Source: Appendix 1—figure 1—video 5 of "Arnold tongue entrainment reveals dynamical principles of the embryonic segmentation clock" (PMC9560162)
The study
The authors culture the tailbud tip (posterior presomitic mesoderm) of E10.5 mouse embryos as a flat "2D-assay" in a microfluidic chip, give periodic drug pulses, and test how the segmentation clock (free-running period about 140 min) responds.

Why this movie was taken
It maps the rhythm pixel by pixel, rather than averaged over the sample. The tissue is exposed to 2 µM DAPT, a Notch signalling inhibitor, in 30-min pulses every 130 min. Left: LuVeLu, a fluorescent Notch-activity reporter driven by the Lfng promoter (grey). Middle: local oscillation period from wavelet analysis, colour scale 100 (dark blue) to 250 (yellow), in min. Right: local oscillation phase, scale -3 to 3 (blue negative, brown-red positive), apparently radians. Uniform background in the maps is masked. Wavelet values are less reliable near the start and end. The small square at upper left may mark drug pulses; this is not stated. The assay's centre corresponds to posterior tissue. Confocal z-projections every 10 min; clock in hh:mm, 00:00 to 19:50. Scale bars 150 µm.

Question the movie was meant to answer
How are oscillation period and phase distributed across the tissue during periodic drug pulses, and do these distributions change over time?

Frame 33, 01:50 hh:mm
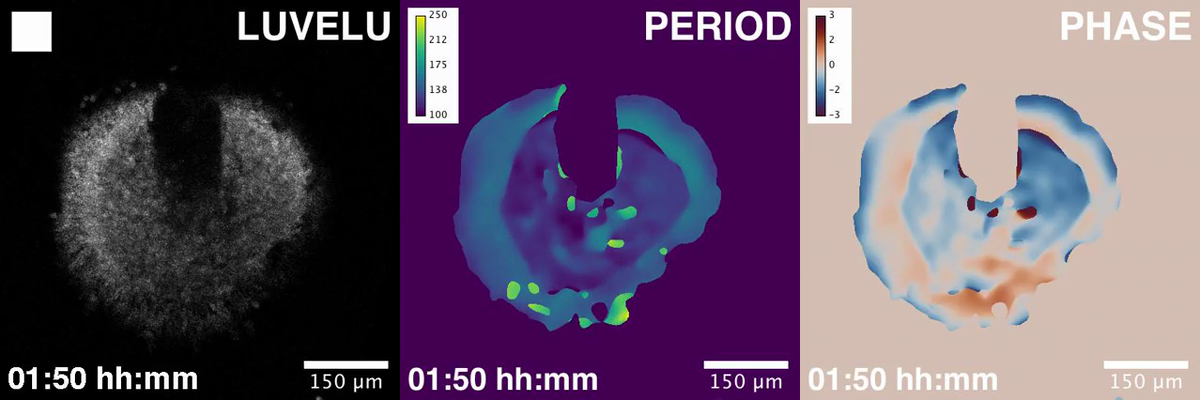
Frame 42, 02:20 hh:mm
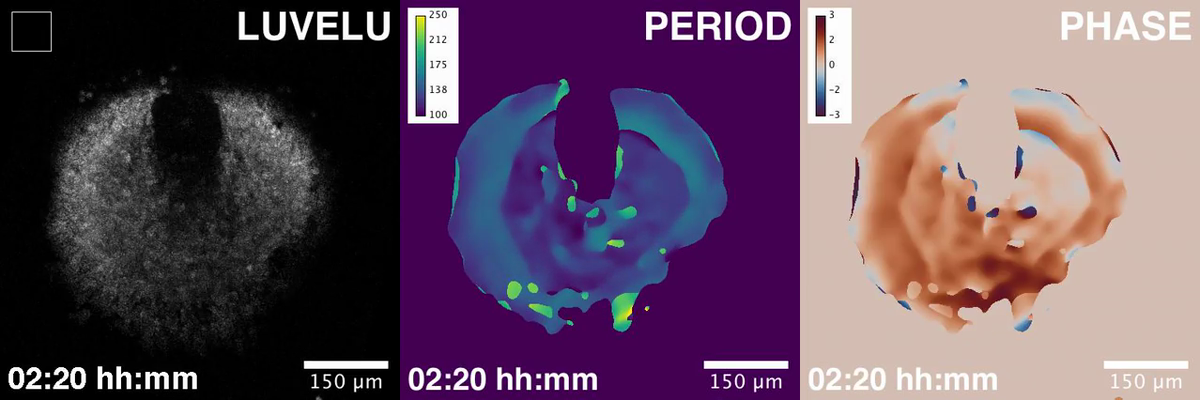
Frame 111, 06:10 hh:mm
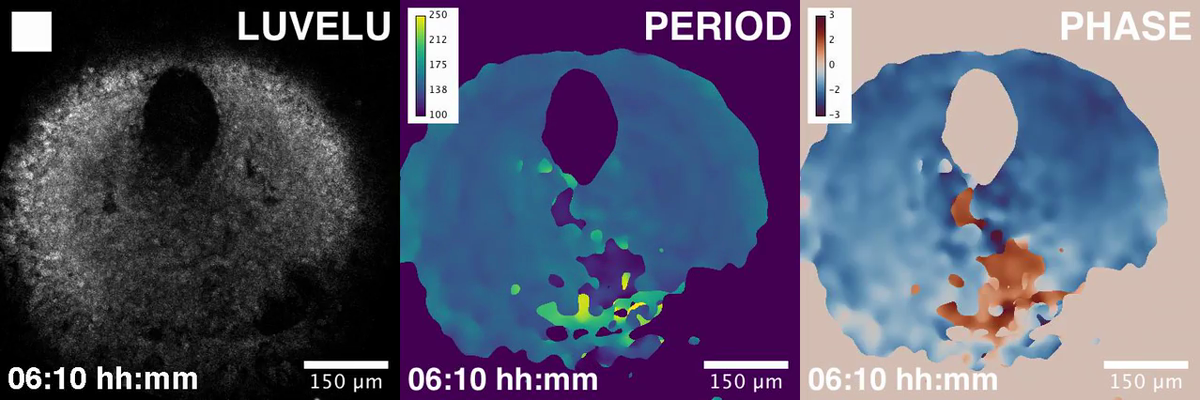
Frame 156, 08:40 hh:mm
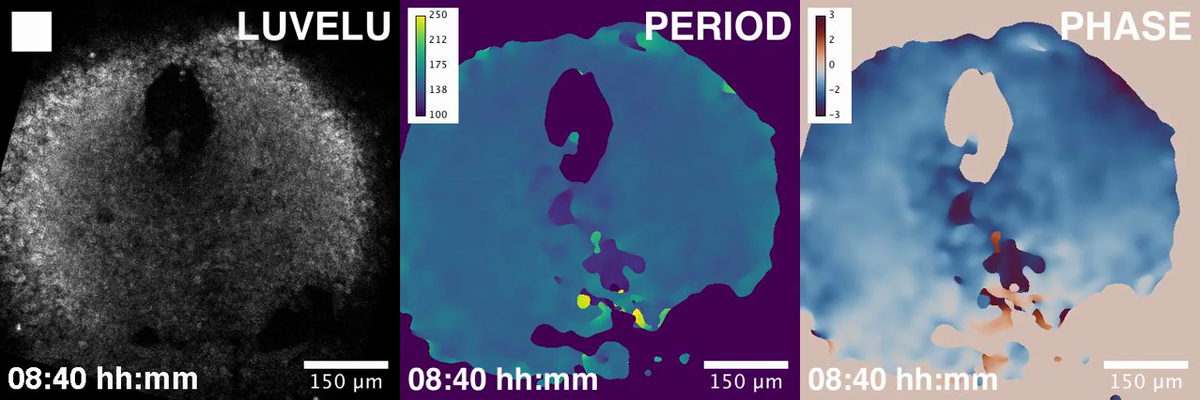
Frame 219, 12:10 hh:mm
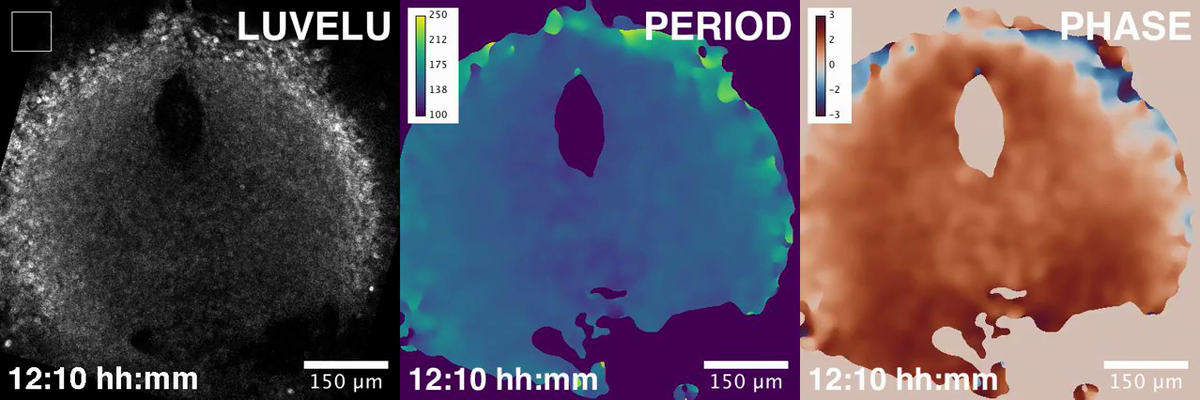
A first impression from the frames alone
Two separated fast islands stay in phase with each other while both are far out of phase with the tissue between and around them. Seen: the crescent and the lobed patch are separated in the map, with centers very roughly 100 µm apart by the scale bar. They nevertheless share nearly the same phase at each sampled time from 04:30 to 09:30: both far ahead at 04:30, both near -2.5 at 05:00, near zero at 05:40, about +1.3 at 06:10, about -2.7 at 06:50, about -1 at 07:20, slightly positive at 07:50, near +3 at 08:30, and about -1.5 at 09:00. At 06:10-06:50 this is nearly half a cycle from their neighbours. Both also map to the same short period. A small island between them has a different phase, so this is not simple smoothing across the gap. Inference: the islands may be surface outcrops of one continuous population, such as a midline strip or a layer at another depth that the z-projection hides. They would then couple to each other better than to the majority. Alternatively, both inherited one phase from the early leading region and simply kept the same intrinsic period. The notes treat this group as one patch and do not explain the shared phase.

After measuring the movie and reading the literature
Two weak midline patches gain an extra beat
In one of one mouse tailbud explants given Notch-inhibitor pulses every 130 minutes, two dim midline patches share a roughly 115-minute rhythm and show five peaks where the tissue beside them shows four, but so weakly that noise in dim tissue is not fully ruled out.

What could not be tested comes first. This is one explant. There are no separate z-slices, no tracked cells, no second 130-min DAPT movie, and the midline of the matching DMSO movie is mostly masked. Neither the cause nor any coupling between the islands can be settled here.

The reader's pattern is in the published maps. The crescent and the lobed patch differ by at most 0.21 rad at all 35 times from 270 to 610 min, both near 115 min while the tissue median is about 150. It is also in the reporter before wavelet analysis: both islands show five peaks between 150 and 720 min where three of three bulk regions show four, whatever the detrending, and the two raw traces correlate at 0.85. Their lead grows to almost a full cycle, so in these traces they rejoin the bulk one beat ahead.

How far above noise is it? Less than the island traces suggest. Those regions were chosen because they looked fast. With a selection-aware null, the total fast area in dim tissue is ordinary (53 points; noise median 45, 95th percentile 73), and only the largest patch stands out (30 against 22). In an unselected tiling, 4 of 98 tiles are fast and none is at the crescent; 1 of 87 coherent tiles advances against the pulses and 86 delay. Nor do all fast patches agree: 3 of 8 at 310 min.

The most economical biology is inheritance. Every measured region shares a first peak near 94-123 min, half the tissue is fast at 100 min, and patches that start together and keep one period stay together. Separated foci from a common cell pool are reported to do this. A hidden coupled layer is unnecessary; the corridor between the islands is only weakly coherent. The islands' sharp outlines partly reflect maps that show only the strongest rhythm.

Against the pulses, the islands move forward and the bulk back until both settle at about 2.2-2.4 rad. The paper already plots samples approaching the locked phase from both sides at 130 min; the possible addition is both routes within one explant. One detail disagrees: its few points near phase 0 shift backward, while the islands moved forward.

Short-period midline islands recur in 2 of 2 DAPT samples in video 1 and are visible but unremarked in Appendix 1-figure 1. The shared out-of-phase state recurs in 0 of 3 phase movies. Raw stacks and midline peak counts in the other 130-min samples would decide it.

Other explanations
1. Noise in dim tissue, with shared phase by chance or by selection (about 22%). For: fast area not above a conservative null; low amplitude; A is missed by the unselected tiling threshold. Against: largest patch exceeds the null 95th percentile; A-B raw correlation 0.85; both carry the same extra peak.
2. Hidden continuous layer or midline population coupled to itself (about 13%). For: maximum projection of three slices. Against: weak corridor coherence; not needed. No slices available, so untested.
3. Wavelet ridge-switching alone (5%). For: sharp island outlines. Against: extra peak is in the raw traces.
4. Shared brightness or focus change (4%). For: correlation 0.45-0.53 with one corner. Against: that corner's mean is 0.0 and bulk and gap lack the rhythm.
5. Direct drug-pulse readout (3%). Against: about 115 min, not 130; peaks drift against pulses.
6. Cell movement through fixed regions (3%). Not testable without tracking.

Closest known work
Nearest: PMC9560162 (source, opened in part). Same: assay, period gradient, convergence from both sides across samples, unremarked midline islands in a figure. Left as new: both routes, one cycle apart, apparently within one explant.
PMC4752819 (opened in part): physically separated foci from one mixed cell pool oscillate in synchrony, so shared phase need not mean contact. Differs: re-aggregates, no pulses.
PMC11388350 (opened in part): intermixed cell groups resolve winner-takes-all, with a loser near antiphase shifting by pi. Differs: mixed cells, not patches.
PMC7984840 (not opened; search abstract only): zebrafish local resynchronisation after Notch inhibition.
Two searches on re-entrainment by partition gave no direct match; searches cover only titles and abstracts.

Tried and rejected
- First decode gave no output; redone in a check.
- Noise: AR(1) null passed but was circular; selection-aware null passed only for the largest patch, failed for total area. Noise is kept as the main rival.
- A a check phase-randomised null at R2 >0.75 was uninformative: 0 tiles observed reach that level.
- Detrending dependence: rejected at 180, 240, 320 min.
- Common-mode brightness: disfavoured.
- Continuous strip on the A-B line: neither shown nor excluded.
- Peak-count maps: 168 of 214 island pixels show 5 peaks with an absolute threshold but only 94 of 214 with a stricter relative one. Extra counts elsewhere (dorsal tips in video 4, scattered in video 3) are not counted as repeats.
- Not possible: z-slices, cell tracking, an unmasked 130-min DMSO midline, replicate 130-min DAPT movies.

